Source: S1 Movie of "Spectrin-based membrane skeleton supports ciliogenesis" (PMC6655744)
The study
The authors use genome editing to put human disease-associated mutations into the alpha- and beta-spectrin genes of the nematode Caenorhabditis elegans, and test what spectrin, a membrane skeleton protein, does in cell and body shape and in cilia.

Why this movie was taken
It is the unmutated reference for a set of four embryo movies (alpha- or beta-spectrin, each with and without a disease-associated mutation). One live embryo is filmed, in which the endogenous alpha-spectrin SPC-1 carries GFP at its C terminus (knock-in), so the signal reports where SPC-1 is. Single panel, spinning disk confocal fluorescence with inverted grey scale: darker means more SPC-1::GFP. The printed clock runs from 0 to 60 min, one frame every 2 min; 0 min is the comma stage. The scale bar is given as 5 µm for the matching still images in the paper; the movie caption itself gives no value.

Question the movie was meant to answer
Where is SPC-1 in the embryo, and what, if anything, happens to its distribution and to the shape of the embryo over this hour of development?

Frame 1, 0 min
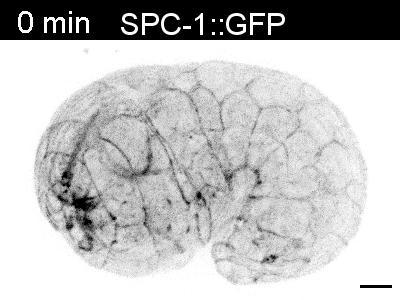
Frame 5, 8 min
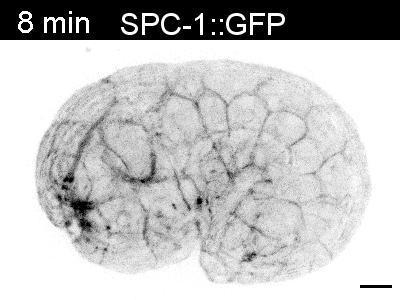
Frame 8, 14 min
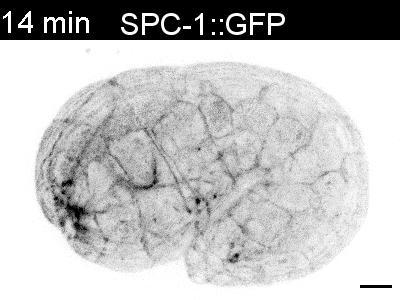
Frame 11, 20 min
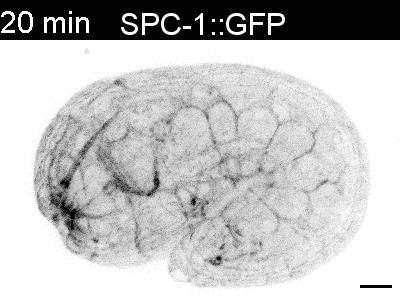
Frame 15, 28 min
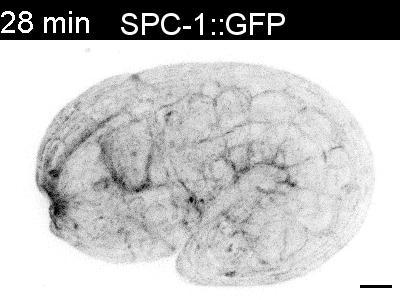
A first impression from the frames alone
A fine SPC-1 strand lengthens steadily behind the nose cluster before the fast movements begin. Seen: the nose cluster has only short spikes at 2 to 6 min. A thin line trails from it by about 10 to 12 min, is clear at 16 to 20 min, and reaches roughly 8 to 10 µm at 26 min (5 µm bar). The change is gradual, in the calm phase when neighbouring structures keep their places, so sudden roll is a poor explanation. The notes do not describe it. Inference: it could be a sensory dendrite bundle drawn out between nose and cell bodies, or a pharyngeal or lumen boundary being laid down. If it is a dendrite bundle, spectrin is present while the process is being stretched. Slow entry into the focal plane remains possible.

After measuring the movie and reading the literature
A spectrin-marked head strand behind the nose lengthens
In one live worm embryo the visible part of a thin spectrin-marked line running inward from the nose becomes longer over about 20 minutes, most likely a sensory nerve process of a kind already known to be drawn out at this stage, although the change is only modest and part of it may be the line coming into view.

At comma stage the worm embryo builds its head: sensory dendrites are drawn out between tips at the future mouth and cell bodies behind. The first reader saw a fine SPC-1::GFP line lengthen behind the nose in this period and asked whether it is a dendrite.

The decisive tests, a z-stack and a neuronal marker, cannot be run on these movies, so identity and true growth remain inferred. The measurable claim also shrank on checking. With a hand-set start the dark part grows from 3.4 to 7.4 µm between 6 and 26 min. With an automatic start it is 0.134 +/- 0.057 µm/min, p 0.044, and not significant at two of four thresholds. One of seven other directions from the nose also gave a significant slope. The far third of the line is no stronger than ordinary boundaries in 8 of 11 frames. The line is already present at 6 min, and 8-10 µm is reached only with a loose cut.

The reader's argument that neighbours stay put is wrong. The nose cluster moves 16 px, a ventral boundary 11 px the same way, and the curved band 22 px downward. The ventral image changes abruptly at frames 8-13 while the trunk does not. Some of the gain may be the line entering the plane, and which end moves depends on the reference.

A dendrite is still the best reading, about 0.6. The line is one of a fan of processes from the nose, and such processes appear in 3 of 3 other embryo movies. Lengthening was measured in 2 of these 3: an SPC-1 mutant strand, 3.8 to 7.1 µm in 14 min, and a thick beta-spectrin bundle, 4 to 17 µm in 38 min. It was absent in the beta-spectrin mutant bar and in a thin beta-spectrin strand, and in the dorsal band of this embryo: 3 of 6 structures in all. The stage matches published amphid dendrite extension and movement of other sensory pores.

The source paper does not describe embryonic dendrites in any passage found. Fig 1F shows the mutant's fan and the beta-spectrin bundle but skips 16-26 min, and Fig 4E already shows SPC-1 on worm dendrites. Searches found no spectrin on dendrites during embryonic extension, but covered only titles and abstracts.

What remains new is narrow: the timing of an expected protein on a known process, in one wild-type and one mutant embryo. Stretching of the strand, or any mechanical role for spectrin there, is untested.

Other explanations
1. Entry into the focal plane, fully or mostly: about 0.25. For: a faint path already exists at 6 min, tissue shears, correlation dips at frames 8-13, the strand vanishes at 28 min, and the trend is threshold-dependent. Against: positive trend over 11 frames and lengthening in S2 and S3. It may also contribute if the strand is a dendrite. The deciding test, a z-stack, cannot be run. 2. A cell-cell boundary in the ventral head that darkens as cells rearrange: about 0.1. For: the far third is no stronger than ordinary boundaries. Against: the near third is stronger in 10 of 11 frames and starts at the nose cluster. 3. Pharyngeal or lumen boundary: about 0.04. For: the pharynx also reaches the mouth. Against: thin, one of a fan, no second wall seen. 4. Display artefact, repeated frames or bleaching: below 0.02; mean grey is 215.0-217.6 in frames 1-15 apart from blank frame 3 and no frames repeat.

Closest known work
Nearest opened: PMC6400498: amphid dendrites extend together from a comma-stage rosette over 60-90 min, tips carried anteriorly by the epidermis, cell bodies nearly still, then retrograde extension. Same: place, stage and time scale. Differs: membrane and PAR-6 markers, no spectrin in the passages found. PMC7900421 (opened): amphid dendrites elongate coupled to pore movement; labial and cephalic pores move independently to the mouth. Same: several sensory organs converge on the nose. Differs: no spectrin. PMC6655744, the source (opened): SPC-1 on sensory dendrites of worms (Fig 4E), not during embryonic extension. PMC6007932 (opened): loss of SMA-1 lets the URX dendrite overgrow in adults after normal embryonic extension; another spectrin, non-autonomous, late. PMC10308243 and PMC5298879 (abstracts only): spectrins in the vulva; UNC-70 protecting axons from mechanical stress. Left as new: only the embryonic timing, SPC-1 on a candidate dendrite while it is being drawn out. None of 7 searches of titles and abstracts found that.

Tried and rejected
Against the reading: S1 thick dorsal band not significantly longer (13.0 to 17.1 µm, p 0.17, one tracing failure at frame 8); S4 bar flat and S3 thin strand falling, not significant; a threshold of >30 gives no lengthening with either start (p 0.20, 0.92); 1 of 7 rotated null directions significant. Methods dropped: threshold components of the S3 bundle merged with neighbours, replaced by paths; arc profiles were too unstable to count strands; the first cup measurement hit its window edge, redone; phase correlation of small head regions was inconsistent. Limits: end points of all traces and starts in S2-S4 were set by hand; each strand is one example chosen by eye. Most trailing values in the rotated null were about 0.5 µm, meaning no line was found there.

